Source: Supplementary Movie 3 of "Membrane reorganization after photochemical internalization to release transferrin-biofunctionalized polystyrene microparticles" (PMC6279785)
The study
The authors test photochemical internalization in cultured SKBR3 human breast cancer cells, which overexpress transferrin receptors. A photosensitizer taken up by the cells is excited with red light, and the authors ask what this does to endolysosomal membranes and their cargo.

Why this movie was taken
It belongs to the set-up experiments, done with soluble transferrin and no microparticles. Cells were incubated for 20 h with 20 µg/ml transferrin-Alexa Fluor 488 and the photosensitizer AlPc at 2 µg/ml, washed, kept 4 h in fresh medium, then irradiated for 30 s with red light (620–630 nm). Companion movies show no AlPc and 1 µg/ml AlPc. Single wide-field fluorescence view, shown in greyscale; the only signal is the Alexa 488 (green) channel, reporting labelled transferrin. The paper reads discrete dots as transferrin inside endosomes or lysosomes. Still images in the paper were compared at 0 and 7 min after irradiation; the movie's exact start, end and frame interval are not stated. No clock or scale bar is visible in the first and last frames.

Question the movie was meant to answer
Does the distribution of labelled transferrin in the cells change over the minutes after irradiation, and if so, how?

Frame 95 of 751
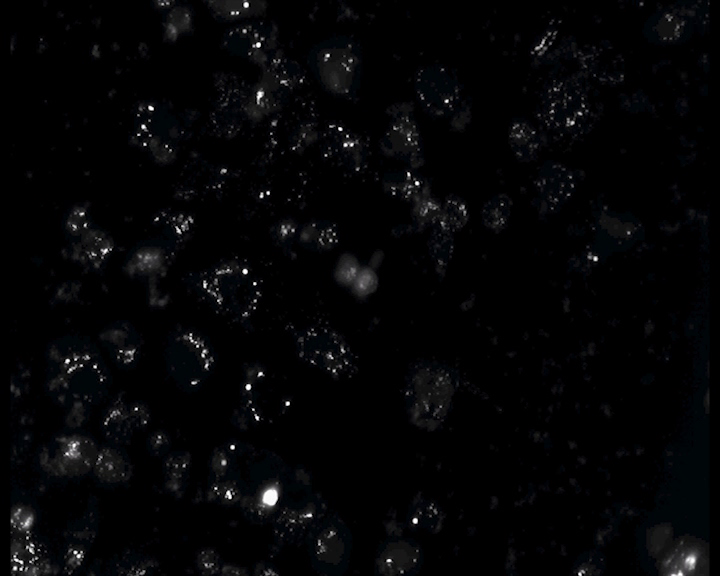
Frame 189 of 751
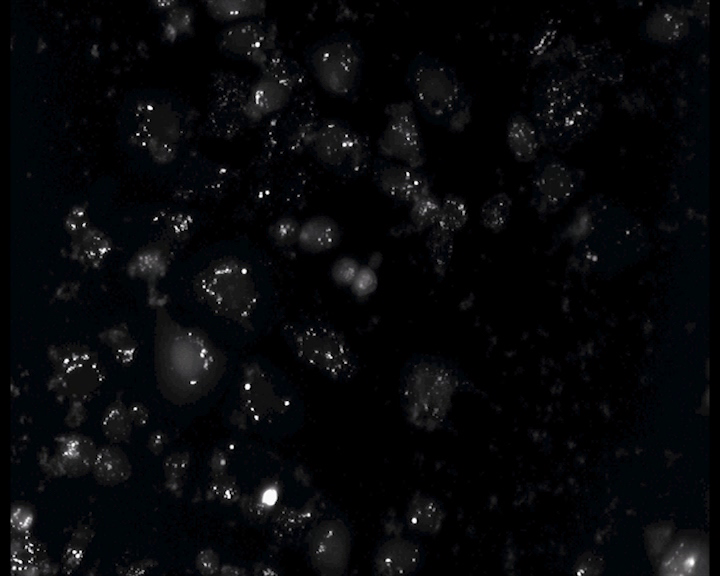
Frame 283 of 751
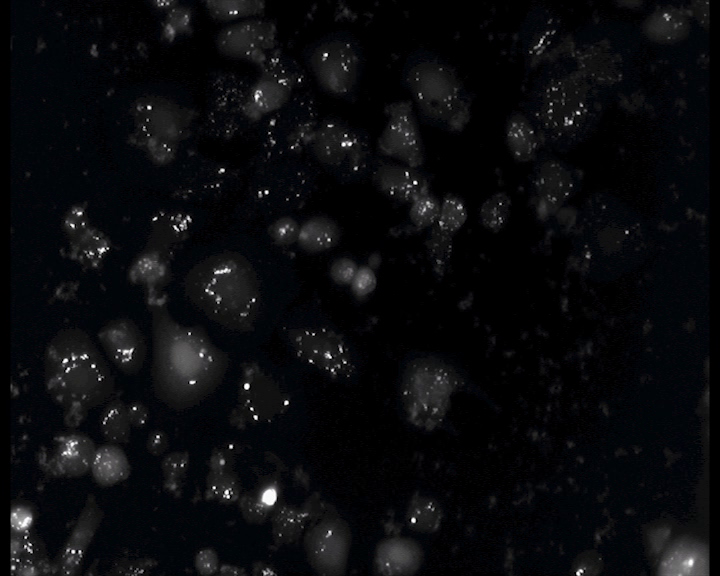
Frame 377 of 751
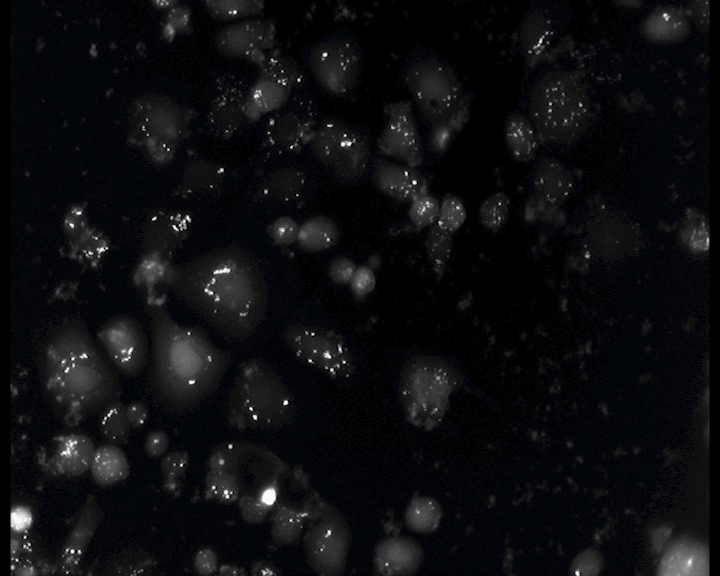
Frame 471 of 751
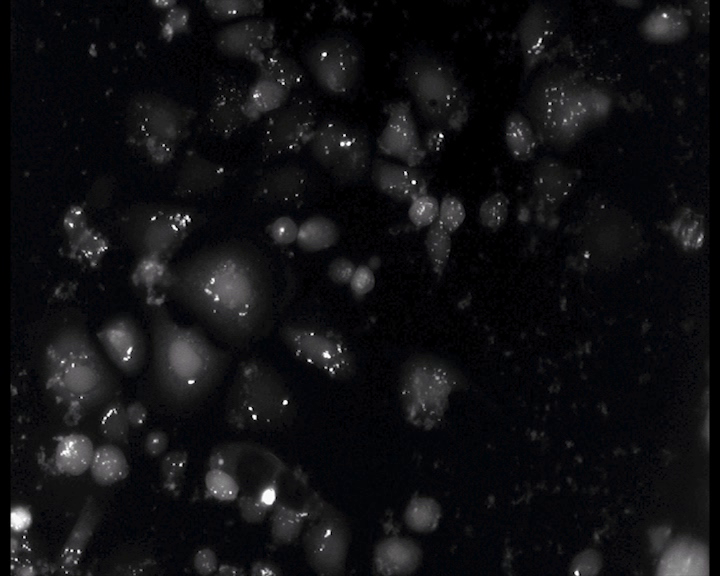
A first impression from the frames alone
Endolysosomes keep rupturing one at a time to the end of the movie, although red irradiation lasted only 30 s. Seen: single dots vanish with a haze step in the same cell near frames 194, 357, 366, 520, 629, 710 and 750, so release is a long series of discrete events and had not ended. Known: singlet oxygen lives for microseconds, so it cannot directly cause late failures unless it is being made again. Inference: oxidised membranes may weaken over time through lipid peroxidation, osmotic swelling or loss of repair, or the imaging light may keep exciting AlPc or the dye. The frame interval is unknown, so the delay cannot be given in minutes.

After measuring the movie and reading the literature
Loaded endosomes burst singly for minutes after light
After a 30-second red-light dose, individual transferrin-filled spots vanish abruptly, one by one, through nearly the whole recording in two of two photosensitizer movies and not in the one movie without photosensitizer; the same kind of delayed bursting was published in 2015 with other dyes.

Tests that would settle the cause are missing: no AlPc cells were filmed without the red pulse, with dark gaps, or with a rupture or oxidation marker. What follows is therefore firm on the events and open on their cause.

Cells loaded with fluorescent transferrin and AlPc do not lose their dots all at once. Tracking finds 124 abrupt disappearances in the 2 µg/ml movie, from before frame 100 to frame 719, with single traces to about frame 723 of 751. Most rows of a gallery of 24 events are convincing by eye; about four dim ones are not. In the last 30 frames only 3 of 530 dots, all faint, are lost, so the reader's event near 750 is not confirmed. In clear cases a dot vanishes and its cell fills with haze, as at frames 365 to 367. As a group, 58 bright events carry a larger haze step than matched surviving dots (1.03 versus 0.23, p=0.001), but only about a quarter stand out singly. Nearby losses are not clustered in time.

The 1 µg/ml movie has 110 such events; the no-AlPc control has none, against about 218 expected. The same rule recovers 34 of 100 dots erased artificially in the control, so zero is informative and all counts are lower bounds. Background brightens in the control too, so slow haze growth is weaker evidence.

Figure 1a shows crops of this field labelled 0 and 7 min that resemble the first and about the last frames. If so, frames are about 0.56 s apart and late events fall beyond six minutes. This clock is inferred by eye; haze taking a few frames to cross a cell agrees with it.

Delayed, independent failure of oxidised membranes is the natural reading. It is published: after a light pulse, single endosomes burst seconds to minutes later, and a hidden step after singlet oxygen was proposed (PMC4685267). One difference remains. There, 74% burst within 90 s; here losses are rare at first (4 of 848 dot-windows, later 30 of 1379, windows chosen after inspection). Constant hazard is rejected only modestly (p=0.02 and p=0.007), and a later decline depends on the counting method. Because the red pulse was given on a separate device before imaging, a slow start could reflect multi-step failure or added damage from the imaging light.

The paper reports dot counts at 0 and 7 min only. The observation is real and repeats; its message is already known. The useful leftover is a cheap control: film AlPc-loaded cells without the red pulse.

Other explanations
1) The 470-495 nm imaging light keeps exciting AlPc (with Alexa 488 present). For: the pulse was given on a separate device before imaging, yet losses are few at the start: 4 of 848 dot-windows at frames 7-87 vs 30 of 1379 at frames 107-287, p=0.001; 1 µg/ml: 1 of 1274 early vs 32 of 2444. Those windows were chosen after seeing the data. Against: the tracked hazard is 0.71, 1.03 and 0.70 per 1000 in successive thirds, not rising with cumulative exposure, though depletion could hide that; AlPc absorbs weakly in this band (established knowledge). Cannot be excluded; about 0.4 that it contributes materially. 2) Alexa 488 plus imaging light alone: not supported; 0 events in the no-AlPc control at longer filming, assuming equal lamp setting, which is not stated. 3) Focus, drift, bleaching or display gain: background rises in all three movies including the control, so slow brightening is partly display or camera, but abrupt dot losses are absent from the control; about 0.03 for the bulk. 4) Domino rupture: no clustering, though with about a third of losses detected the test is weak; about 0.05. 5) Exocytosis, fusion or occlusion: possible for dim events without a visible haze step; under 0.1 for the bulk.

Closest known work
PMC4685267 (opened): nearest. Same: light pulse, time-lapse every 5 s, single endosomal dots vanish abruptly with cytosolic dispersion; 204 disrupted endosomes, 151 (74%) within 0-90 s; delay of seconds to minutes said to exceed singlet-oxygen lifetime, with a hidden later step inferred. Differs: CPP-bound Alexa546 sensitizer and FAM-shRNA in CHO cells, front-loaded timing, pre-burst FAM brightening. Left as new here: free AlPc with transferrin in SKBR3, losses few at first, no general pre-burst brightening (median ratio 0.99, n=121; Alexa 488 is less pH-sensitive than FAM). PMC7793540 (opened): review of membrane destabilisation, pH and vesicle photooxidation. PMC11481189 (passages opened): oxidised giant vesicles explode or open transient pores. PMC3056768 (search opening only): TMR-TAT as an endosome-releasing photosensitizer. de Bruin et al., cited in PMC4685267 for live imaging of PCI release, was not found openly.

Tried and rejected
Interlace field asymmetry as a clock: 14 of 124 events show the dot in one field only, all of one sign, but camera integration is unknown. Illumination gradient versus hazard: control bleaching differs across x but focus confounds it; main hazard shows no clear gradient apart from a low leftmost strip. Brightness versus burst time: rho 0.14, p=0.13 and -0.14, p=0.16. Domino clustering: none. Pre-burst brightening: none in general. 'Hazard rises then falls' was narrowed: the tracked hazard peaks at frames 351-400, but fixed-window losses stay at 6-14 per window from frame 107 onward. First detector crashed on the control because it found no events; rewritten in a check. Idea that the 7-min figure panel postdates frame 751 dropped on closer view. A first-frame cohort survival curve was planned but not computed.

